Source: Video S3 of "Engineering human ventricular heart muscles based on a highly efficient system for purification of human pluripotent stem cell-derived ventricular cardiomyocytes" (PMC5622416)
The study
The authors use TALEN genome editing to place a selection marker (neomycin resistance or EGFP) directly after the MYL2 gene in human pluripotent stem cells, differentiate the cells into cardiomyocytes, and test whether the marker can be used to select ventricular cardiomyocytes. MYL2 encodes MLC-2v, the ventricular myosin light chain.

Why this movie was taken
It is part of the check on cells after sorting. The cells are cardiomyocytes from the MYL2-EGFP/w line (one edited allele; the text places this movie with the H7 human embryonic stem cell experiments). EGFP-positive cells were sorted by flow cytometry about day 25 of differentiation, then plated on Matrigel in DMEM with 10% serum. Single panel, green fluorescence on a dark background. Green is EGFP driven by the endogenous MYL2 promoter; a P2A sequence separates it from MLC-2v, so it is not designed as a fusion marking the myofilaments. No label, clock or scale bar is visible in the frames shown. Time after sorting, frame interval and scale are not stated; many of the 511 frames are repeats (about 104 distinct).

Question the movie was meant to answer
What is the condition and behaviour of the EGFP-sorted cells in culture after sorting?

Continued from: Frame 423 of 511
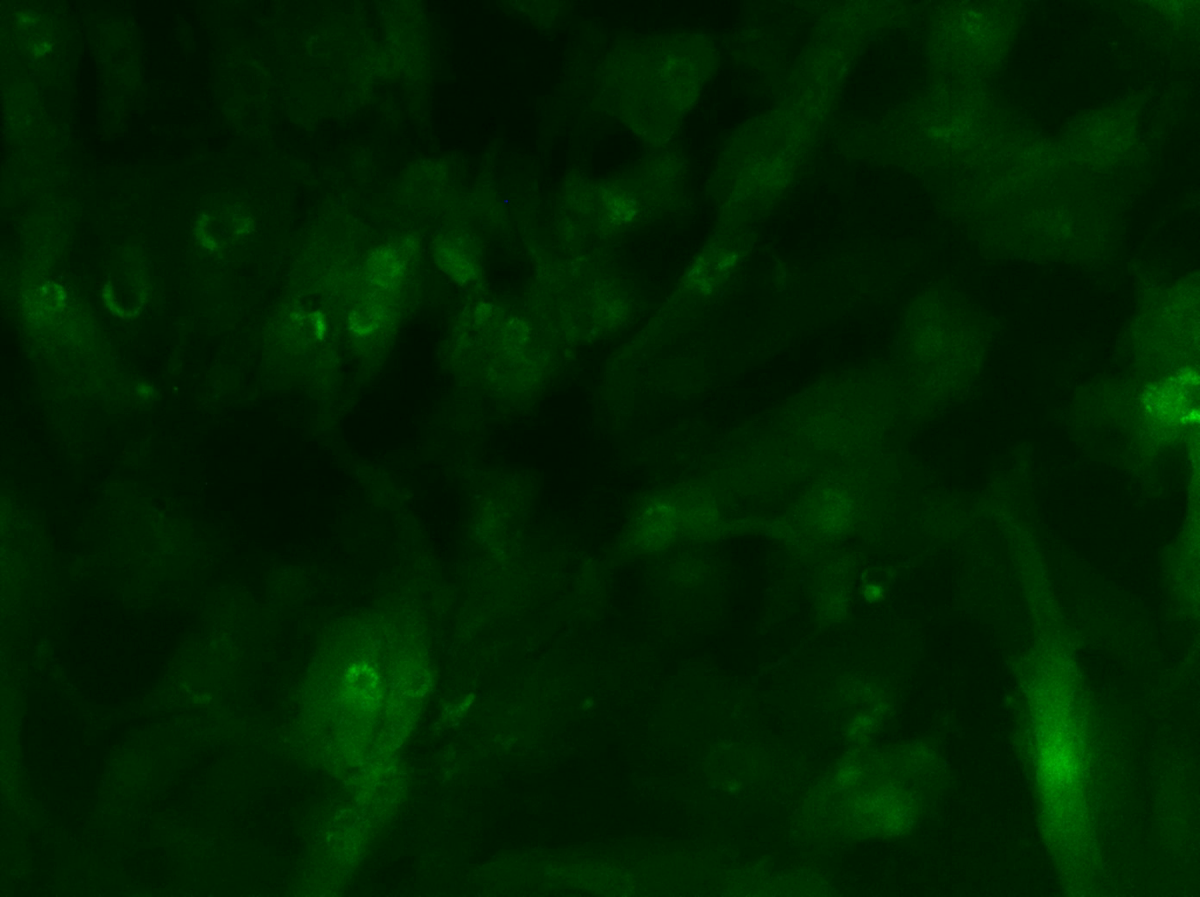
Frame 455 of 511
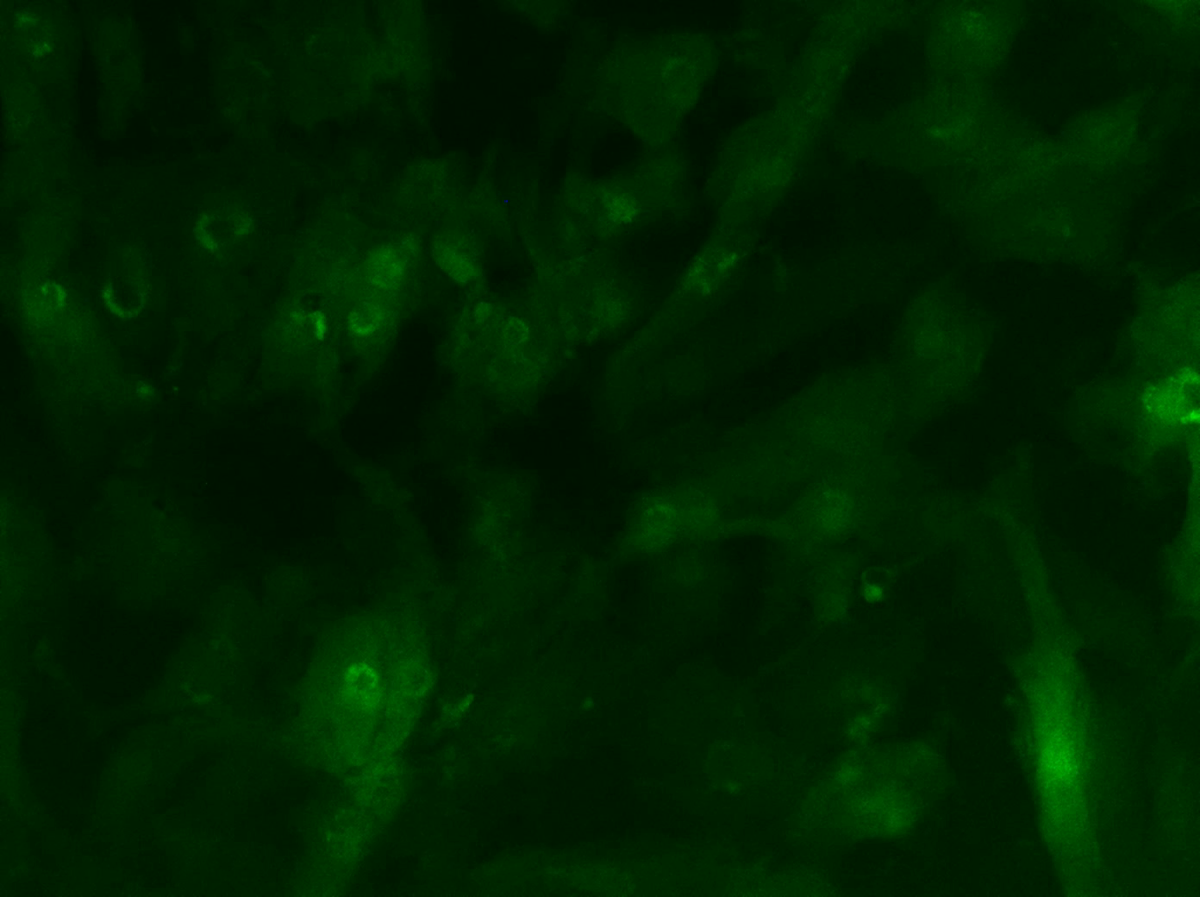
The cardiomyocytes pass through this interval still at rest. The tapered, EGFP-rich cell keeps its length and margin spikes, and the oval cell's central ring, the crowded group and the granular cell's clump hold their places. The pause since the second beat is now about as long as the pause before it, so a cell that fires regularly should be near its next beat.

The granular cell's dark hollow has a clearer edge with a thin brighter rim, while the bright clump below it stays put. This slightly favours a vacuole over a gap at the cell's margin, although the field edge cuts it off and a nucleus or clearer focus cannot be excluded. Faint lengthwise streaks in the tapered cell also look clearer, without cross-striations that would identify sarcomeres. The cells stay spread and EGFP-filled.

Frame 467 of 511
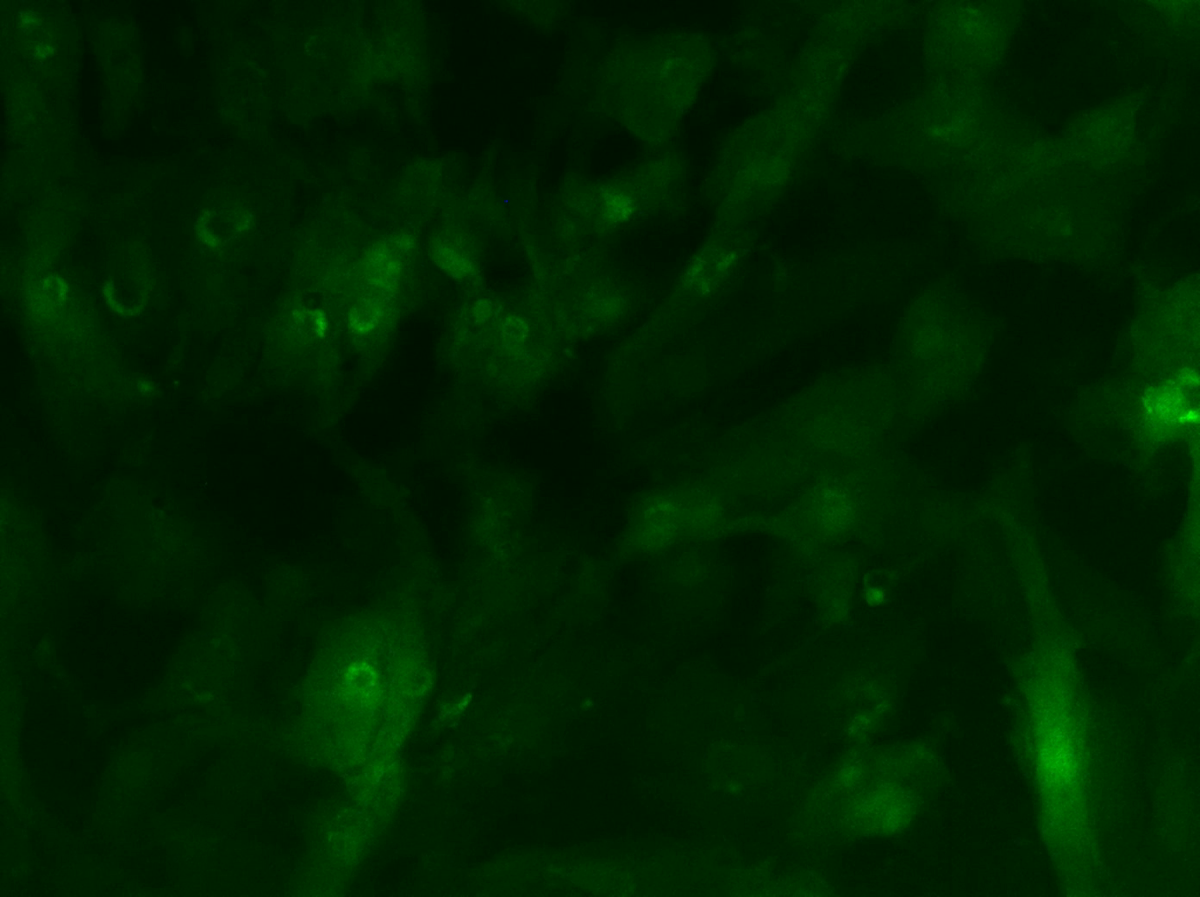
The sorted cardiomyocytes contract a third time, with the largest movement so far. The rings and crescent of the crowded group are drawn toward the dim cells beyond them, while cells on the far side of that area move toward it. The oval cell shifts with the crowded group, the small ring below the joined neighbours goes the other way, and the granular cell's bright clump reaches inward as its interior brightens by about 15%. The pattern matches the first two contractions. It follows the second after ten recorded images, against nine between the first two, so the beating looks rhythmic rather than occasional.

The granular cell's brightening fits thickening as it shortens; its hollow shifts little and does not clearly change size. Beat-to-beat size differs, but sampling different moments of each contraction could cause that.

The body of the tapered, EGFP-rich cell is again shifted slightly, with its thin end fixed and its length nearly unchanged, so high reporter content does not go with large shortening here.

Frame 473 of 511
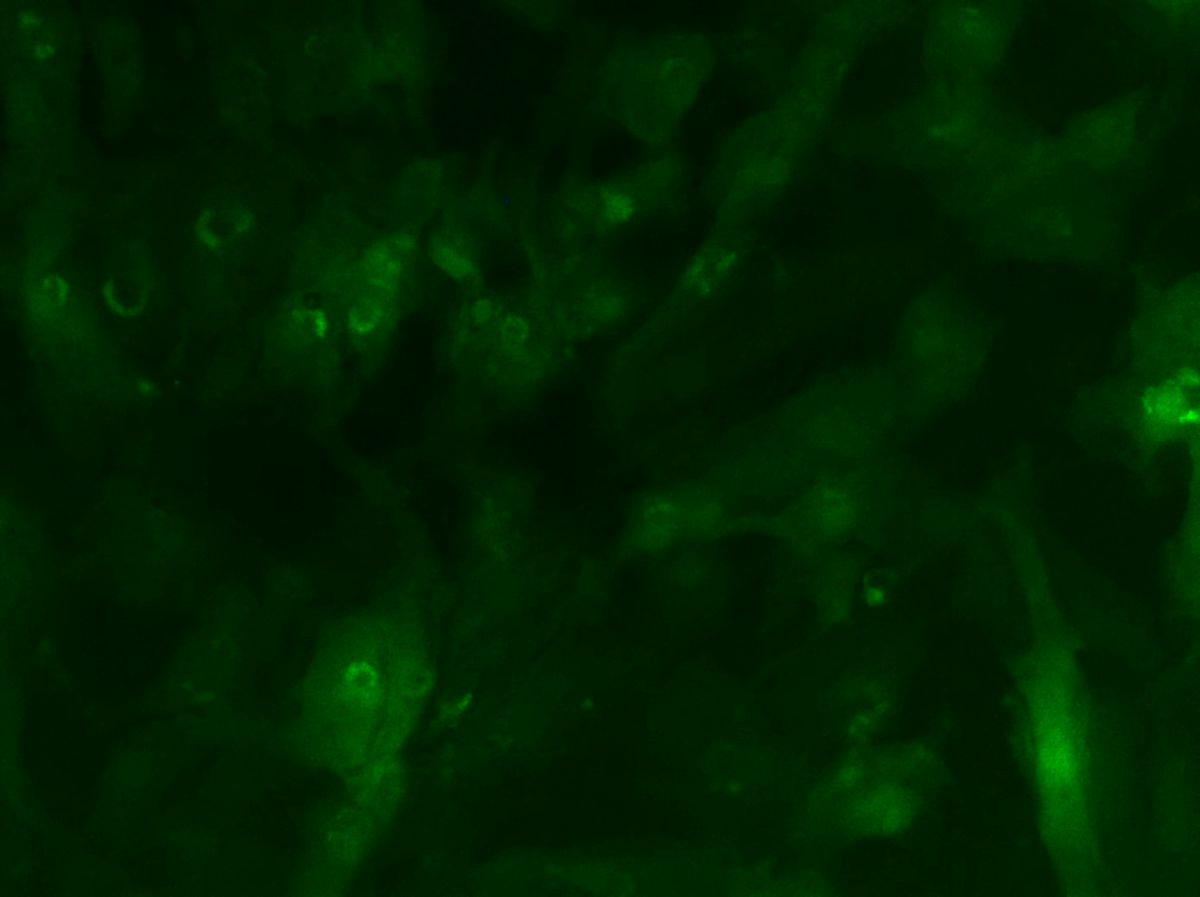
The cardiomyocytes hold the contracted shape they reached at frame 467, and no recoil is recorded yet. In the crowded group the rings and crescent keep their shifted positions, the granular cell stays bright with its clump still reaching inward, and the oval cell's central ring does not move. After two earlier beats this can be placed as the contracted phase, with myosin bearing load, rather than rest. The stretch repeats a single recorded image, so the hold cannot be timed as part of the beat; in single human iPSC-derived cardiomyocytes the fully contracted state lasted only about 30 ms or less [PMC3984432].

The ring edges soften very slightly without moving, which is image noise rather than a change in tension. No cell rounds up, consistent with continued survival.

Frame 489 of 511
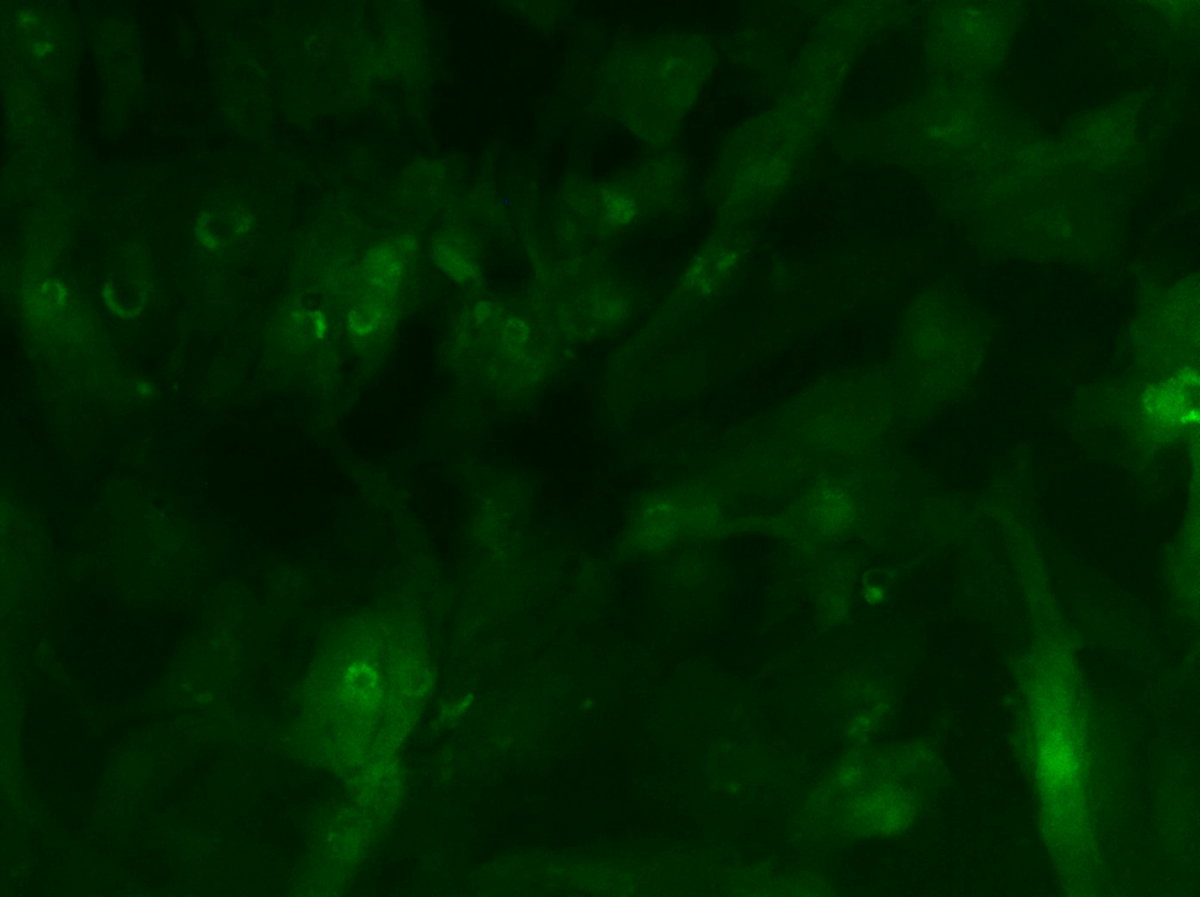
The sorted cardiomyocytes relax from the third contraction, but only partly. The granular cell's clump draws back toward the field edge and its interior dims, recovering about three-quarters of its movement. The crowded group recovers about two-thirds, while the oval cell, the elongated cell, the tapered cell's body and the small ring below the joined neighbours recover only about half. The same order appeared in the earlier relaxations, with the granular cell and crowded group ahead, which suggests a consistent difference between cells in when they are activated, how fast they clear calcium, or how they are held.

This third shift and return supports repeated beating. The movement is small because the cells are spread and anchored, so much of the myosin force is probably borne by the matrix.

The tapered, EGFP-rich cell keeps its length and spikes, so its slight shift could still be passive.

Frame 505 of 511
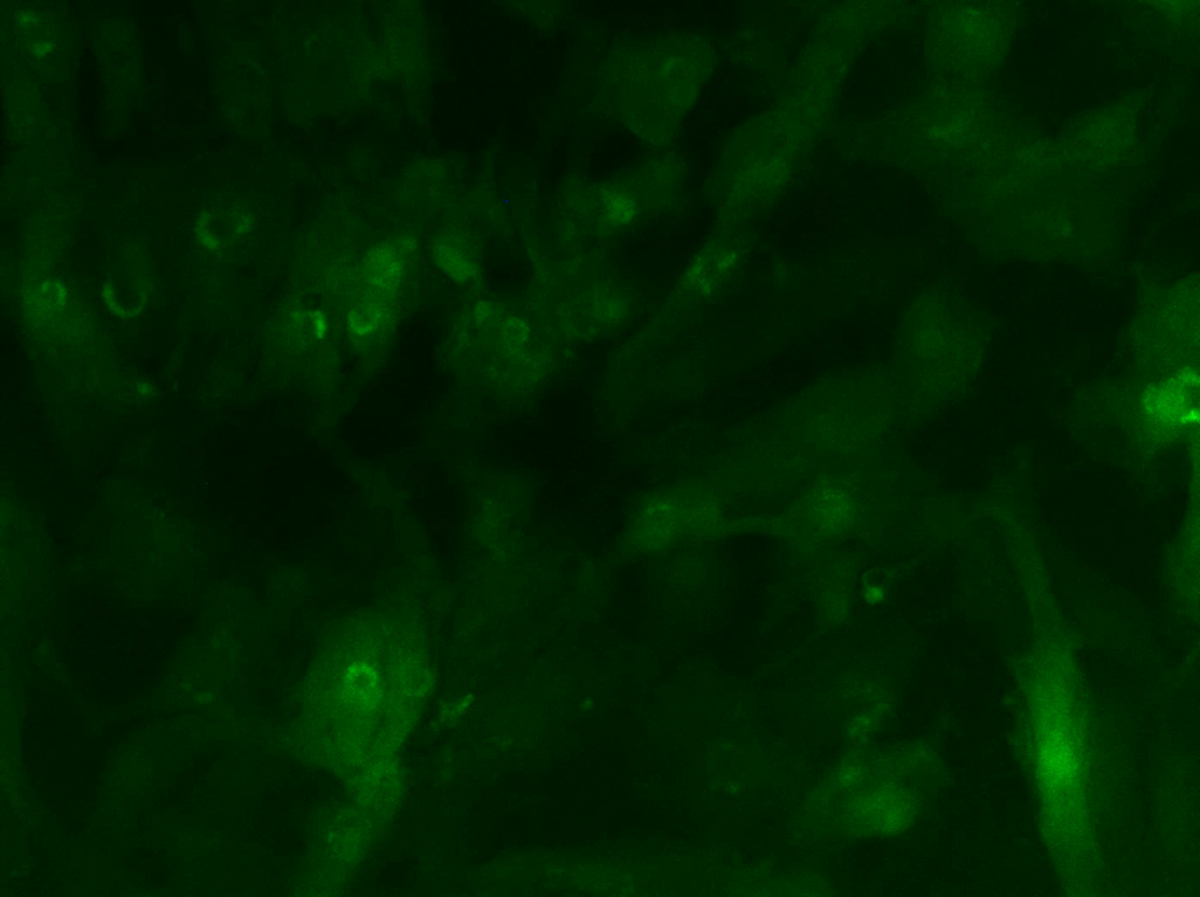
The sorted cardiomyocytes remain partly relaxed in the shape reached at frame 489. The rings and crescent in the crowded group still keep about a third of their displacement, and the oval cell and the small ring below the joined neighbours about half. The granular cell is closer to rest but still slightly bright. The record therefore ends with the third beat's recovery unfinished, and not in the pause between beats. This stretch repeats one recorded image, so the lack of further recoil does not mean that relaxation has stalled.

The flatter look of the oval cell's marginal ring comes without movement and is not evidence of contraction.

The cells remain attached, spread and EGFP-filled. Three contractions with the same pattern, separated by rests, show that cells in this sorted culture beat spontaneously after sorting.

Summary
Sorted human cardiomyocytes carry EGFP made from the MYL2 transcript, so brightness reports accumulated ventricular light chain gene expression, not calcium or force. In a working cell, calcium lets myosin pull on actin, and its removal lets the cell relax.

The 511 frames hold only about 23 recorded images, each repeated for about 22 frames; real time is unknown. Through them the cells stay attached, spread and EGFP-filled, and they contract three times. The first contraction begins at frame 17, peaks at 41 and is mostly released at 63. The second is seen from about 242, starts to release at 266 and is nearly over at 287. The third, the largest, appears at 467, is about half released at 489 and is unfinished when the record ends. Between them (about 85-241 and 310-466) every cell holds the same resting shape. Each time the crowded group is drawn toward dim cells beyond it, cells on the far side move to meet it, the small ring below the joined neighbours moves the opposite way, and the granular cell pulls inward and brightens by roughly 12-16%. The largest shifts are about a tenth of a ring's width. The tapered cell's body shifts slightly, with little change in length. Changes in folds and granules without movement were image texture.

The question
The movie answers it for condition and basic behaviour. The sorted cells persist, attached and EGFP-positive, with no new rounding or blebbing, and cells in this culture beat spontaneously with repeated contraction and full recovery (twice completed). The peaks are nine and ten recorded images apart, so beating looks regular, but three beats are few. The rate in real time is unknown, and if the camera was slow relative to the beat, the apparent slowness could be a sampling effect. Force, calcium, electrical coupling and longer-term viability are not shown, nor is ventricular identity beyond MYL2 reporter activity. Which cells actively shorten and which are pulled is also uncertain, and unlabelled cells could contribute.

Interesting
The granular cell brightens with each contraction and dims with each relaxation, while background and most other cells change little. Free EGFP cannot be made and lost that fast, so cell thickening is the likely cause, with focus as an alternative. I am sure of the change, moderately sure of the cause. Confocal height measurement or a second inert cytoplasmic dye would test it.

The cells do not move in step. The crowded group and granular cell tend to lead, both in the early first contraction and in relaxation, while the oval cell, the tapered cell's body and the small ring below the joined neighbours lag. This could be delayed conduction, different calcium clearance or slow passive recoil. Confidence is moderate because each beat has only two or three displaced images. Fast calcium or voltage imaging, with and without a gap-junction blocker, could separate them.

The tapered cell is among the most EGFP-rich yet hardly shortens, while dimmer cells move more. MYL2 output may not predict visible shortening, or this cell may be contracting isometrically. Traction force could be compared with EGFP level in single cells.

Several cells carry persistent bright rings, crescents or granules that travel with the cells during beats, so they lie inside or firmly attached. They may be autofluorescent vesicles, vacuoles from sorting stress, material around nuclei, or attached dying cells. I am sure of the structures, not their identity. Unedited sorted controls, LysoTracker, a nuclear dye and annexin V would distinguish these.

